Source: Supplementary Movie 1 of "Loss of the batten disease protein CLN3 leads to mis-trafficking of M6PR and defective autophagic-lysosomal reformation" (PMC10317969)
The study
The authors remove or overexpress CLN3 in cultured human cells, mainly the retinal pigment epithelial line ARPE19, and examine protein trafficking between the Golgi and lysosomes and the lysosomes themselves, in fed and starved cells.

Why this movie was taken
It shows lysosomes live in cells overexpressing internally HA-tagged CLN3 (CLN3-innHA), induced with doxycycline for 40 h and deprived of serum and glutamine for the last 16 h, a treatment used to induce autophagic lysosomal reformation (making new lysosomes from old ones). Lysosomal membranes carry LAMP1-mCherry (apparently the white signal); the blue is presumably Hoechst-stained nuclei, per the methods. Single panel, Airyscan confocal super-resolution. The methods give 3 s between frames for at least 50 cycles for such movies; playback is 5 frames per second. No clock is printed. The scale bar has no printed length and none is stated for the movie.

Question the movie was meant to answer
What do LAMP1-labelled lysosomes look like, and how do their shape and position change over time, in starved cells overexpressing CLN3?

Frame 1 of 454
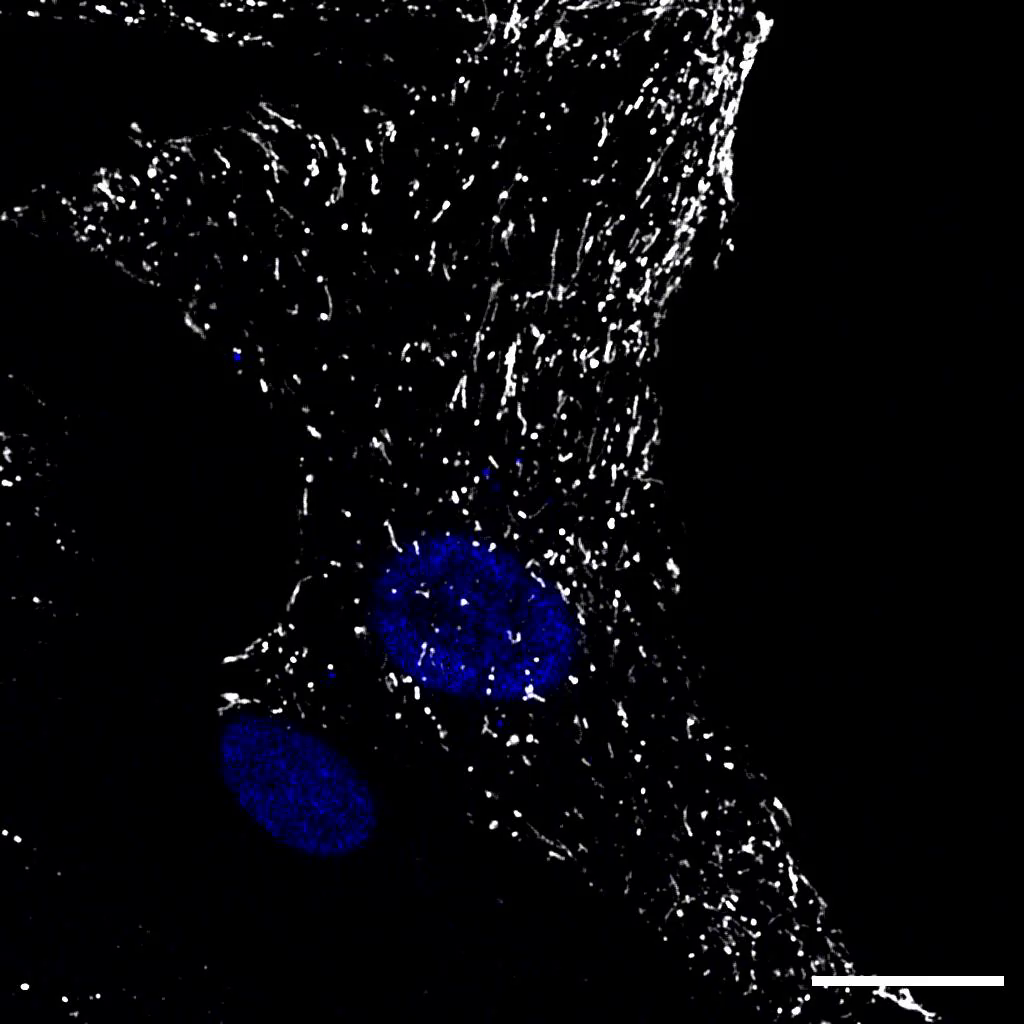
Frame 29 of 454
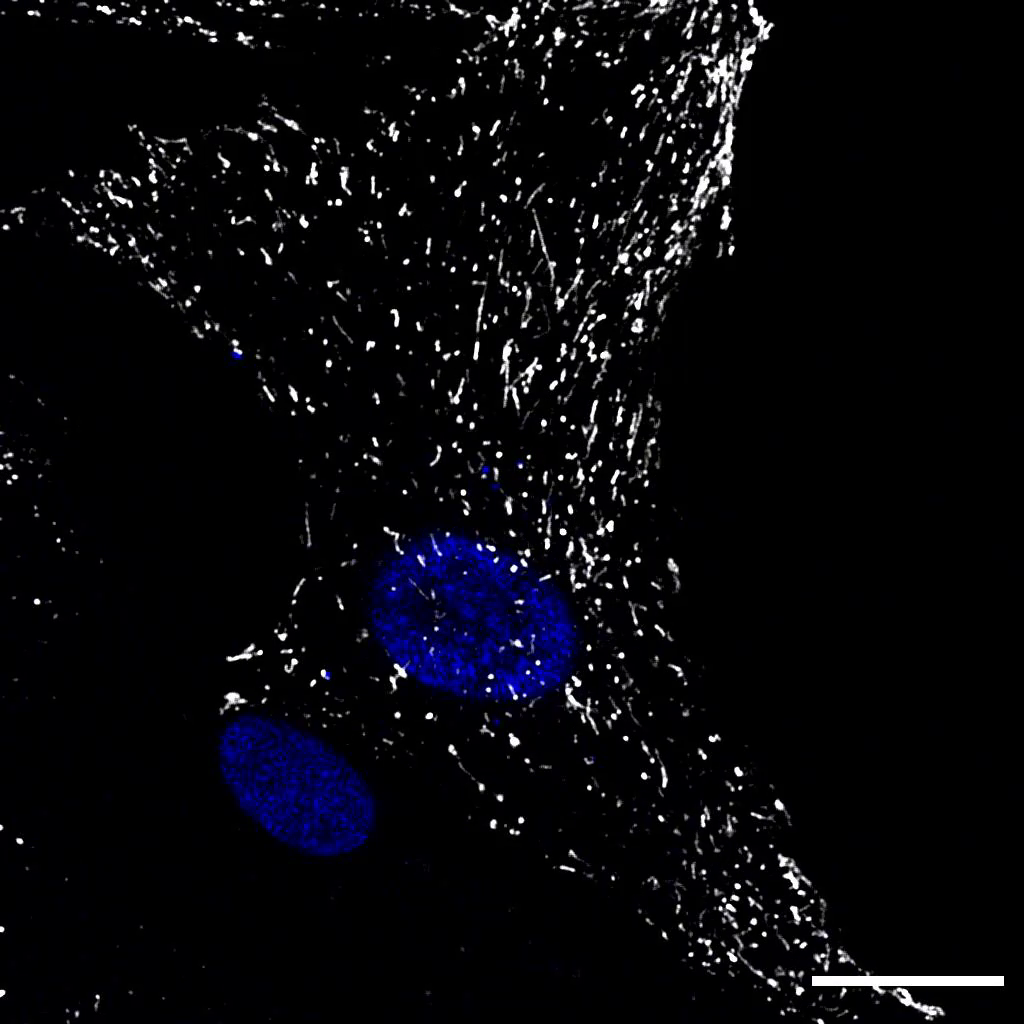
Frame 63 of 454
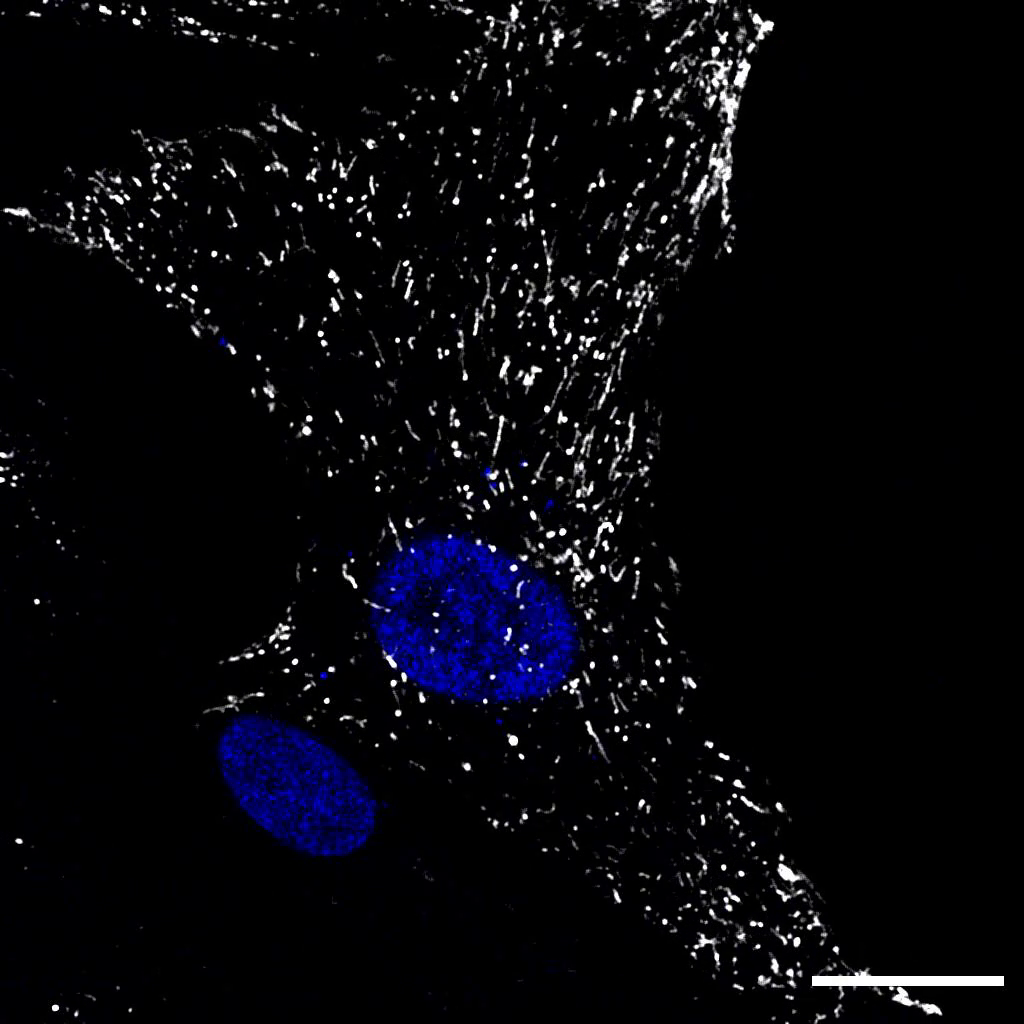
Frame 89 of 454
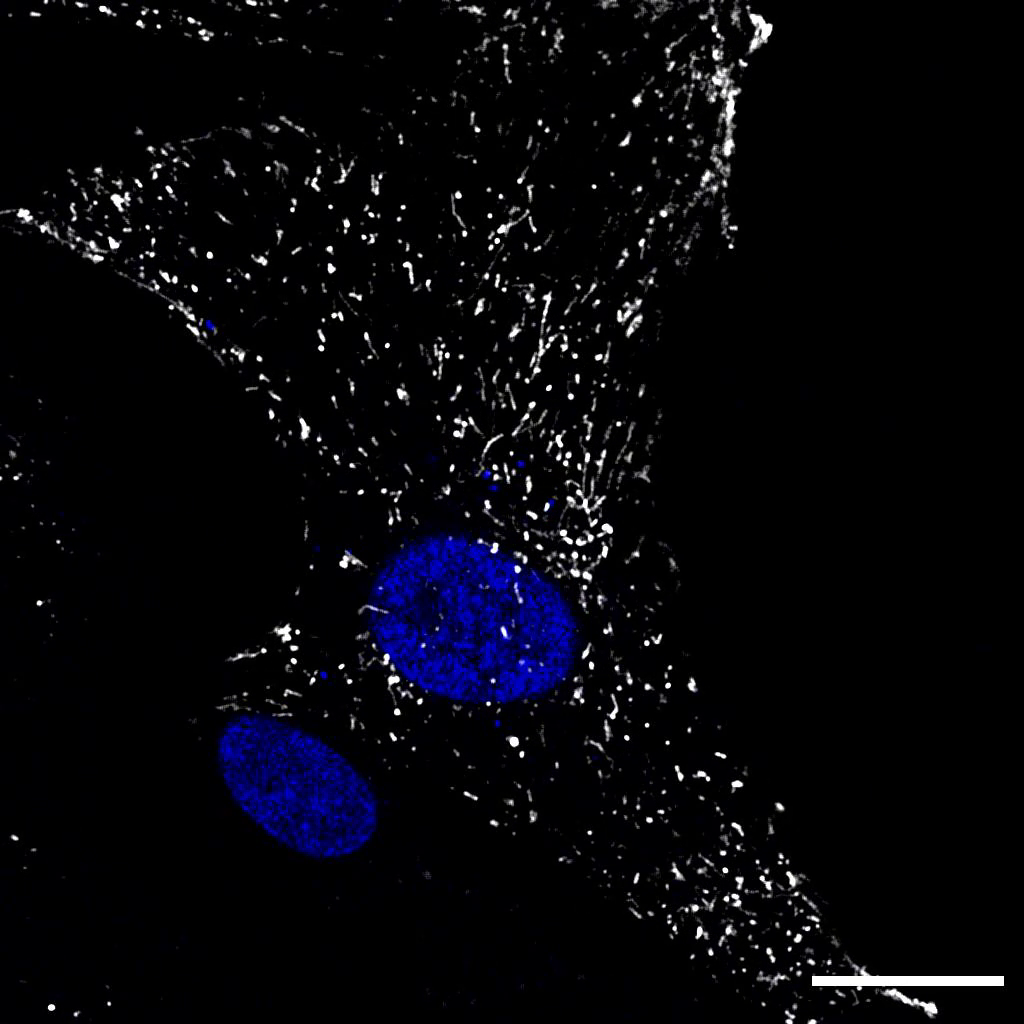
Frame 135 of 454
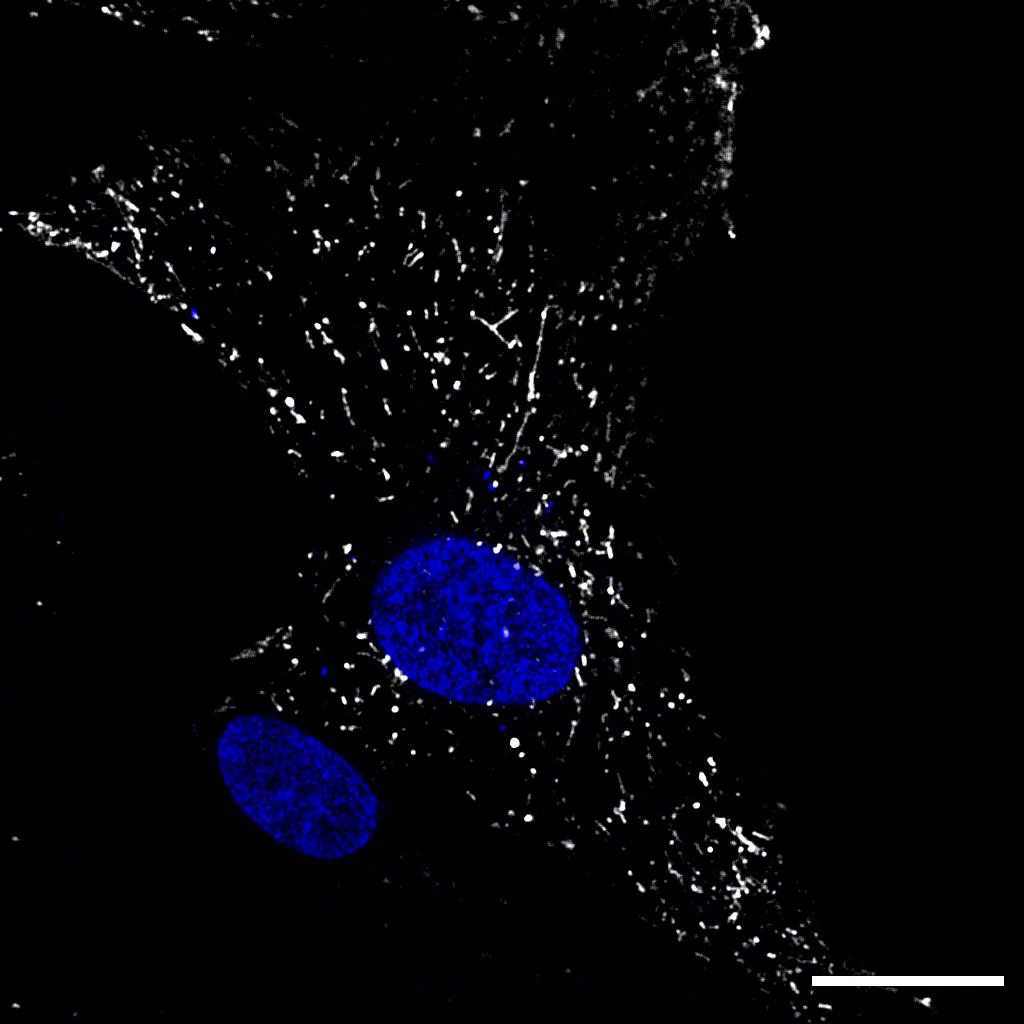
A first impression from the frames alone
Elaborate tubules tend to recur late in each focus-drift cycle, suggesting that lysosome shape depends on height in the cell. Seen: soon after the refocus events (frames 140-178, 269-285, 428-454) the arm shows mostly puncta and short rods aligned with the cell axis. Late in each drift, as the nuclei brighten, long, bent, crossing or branched tubules are prominent (long tubule and cross at 130-135; arch, loop and cross-linked threads at 233-259; crosswise tubule, zigzag and tangle at 361-423). Inference: stubby aligned lysosomes may lie at one level, probably near the substrate, and longer branched ones at another, along differently arranged microtubules. Much of the apparent build-up and break-up of tubules would then be the section moving between layers. The match is imperfect: threads are present at frame 1 and a long tubule exists by 285-296, soon after a refocus. My earlier notes treated focus as a nuisance for single events and did not consider this repeated pattern.

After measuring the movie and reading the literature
Lysosome alignment, not tubule elaborateness, follows focus
In one filmed cell the focus creeps through the cell three times, and in part of the cell the lysosomes each time lose their common direction and regain it at refocus, whereas long or branched lysosomes do not become more common as first thought.

This is one cell, filmed in a single optical section while the focus crept through it three times. The first reader saw elaborate lysosomal tubules return late in each cycle and proposed that lysosome shape depends on height. No z-stack or tubulin label exists, so height and cause stay inferred.

The cycles are real: nuclear signal and outline climb three times and fall abruptly at frames 137-140, 269 and 425.

The shape claim came out against. Lysosomes do not become longer or more branched late. In the middle of the arm both fall in three of three cycles, and branching steps up at three of three refocus events, the reverse of the proposal, although merging of packed lysosomes may add to that. Near the nucleus, branching rises in two of three cycles but length does not, and tortuous objects rise slightly. The measure does find the cross at frame 130 and the chain at frame 245.

The alignment part holds in the core of the arm. Orientation coherence falls from 0.52/0.52/0.51 to 0.36/0.42/0.39 and steps up at three of three refocus events by more than at any other point. An abrupt return exactly at refocus points to the section moving, not to the cell reorganising. Blur does not explain it in the core: matching early images to late sharpness lowers coherence by about 0.01, against 0.08-0.16 seen. Dimming does not explain it either.

Several results limit this. Weighting all parts of the core equally leaves a weaker step, exceeded by 0, 2 and 5 of 142 ordinary time points. The left lobe and lower arm do not step consistently, and within a cycle height cannot be separated from time. In the far arm defocus accounts for the change in cycle 1. After the third refocus, object angles barely recover.

So in this cell the level in focus probably sets how ordered the lysosomes look in the core, and about one extra long off-axis tubule per image late drew the eye. Microtubule arrangement is a plausible but untested cause.

The paper's Figs 6-8, Supplementary Fig. 8 and Rebuttal Fig. 4 count or show tubules without height or orientation. A referee questioned tubule measurement from stills, and this movie was the reply. The other two movies contain no refocus. The nearest paper opened tracks endocytic cargo in 3D, not lysosome alignment. The finding is modest and mainly a caution for reading single-plane movies.

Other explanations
1) Defocus blur. For: sharpness falls late and rises at 3 of 3 refocus events; in the far arm, cycle 1, nothing is left after allowing for sharpness (partial rho -0.10). Against: core and near sharpness falls only 1-5%, which predicts a coherence loss of about 0.01 against 0.08-0.16 seen. About 0.05 for the core; a real share in the far arm.
2) Different regions in focus: the aligned edge bundle fades and the perinuclear cloud appears. For: tile-weighted steps are weaker at reset 3; mid-core tile alignment in cycle 3 does not fall (rho +0.12). Against: near-zone tile alignment falls in 3 of 3 cycles (-0.76/-0.55/-0.72). About 0.15 as main cause; it would still be a focus effect, not cell reorganisation.
3) Real change with time or light. For: cannot be separated inside a cycle. Against: reversal at 3 of 3 refocus events. About 0.05.
4) Eye-catching single tubules. For: no consistent rise in length or branching, long straight tubules are plentiful in frames 1-30, off-axis ones stand out. Best account of 'elaborate tubules late'; about 0.8 for that part.
5) The reverse shape layering: mid-arm lysosomes longer and more branched at the early level. For: falls 3 of 3 cycles, steps up at refocus. Against: packed aligned lysosomes in the brighter early images merge into one object, and near arm and core do not show it. Cannot tell.

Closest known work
Nearest opened: PMC9035719 (passages read): 3D tracking of endocytic cargo in A549 cells. Same: microtubules give cargo mainly lateral motion that differs between periphery and perinuclear zone. Differs: motion, not lysosome orientation, and axial motion was the same across the cell. Left as new: a change of lysosome orientation with focus level in one cell. PMC10317969 (source, opened by passages): same movie, no height or orientation. PMC6697732 (WHAMM, autolysosome tubulation) and PMC8930850 (microtubule transport of organelles in RPE): abstract openings only, no height dependence of lysosome alignment seen there. All ten searches found no paper on lysosome alignment by height; the tool matches only titles and abstracts, so absence is weak evidence.

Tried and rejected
Longer or more branched late: rejected with fixed, ridge and equal-fraction segmentation; mid arm goes the other way. Dimming and blur as the cause in the core: rejected; blur not rejected in the far arm in cycle 1. An earlier check with a fixed 2-px blur was too strong to be a fair model; a check replaces it. Detrended within-cycle correlation: inconsistent, so no dose response. Repeat in left lobe and lower arm: not consistent at resets. Shuffled 18-panel montage (key): the fading edge gives the phase away and no formal score was kept; not used. A check gave no output and was replaced by a check.

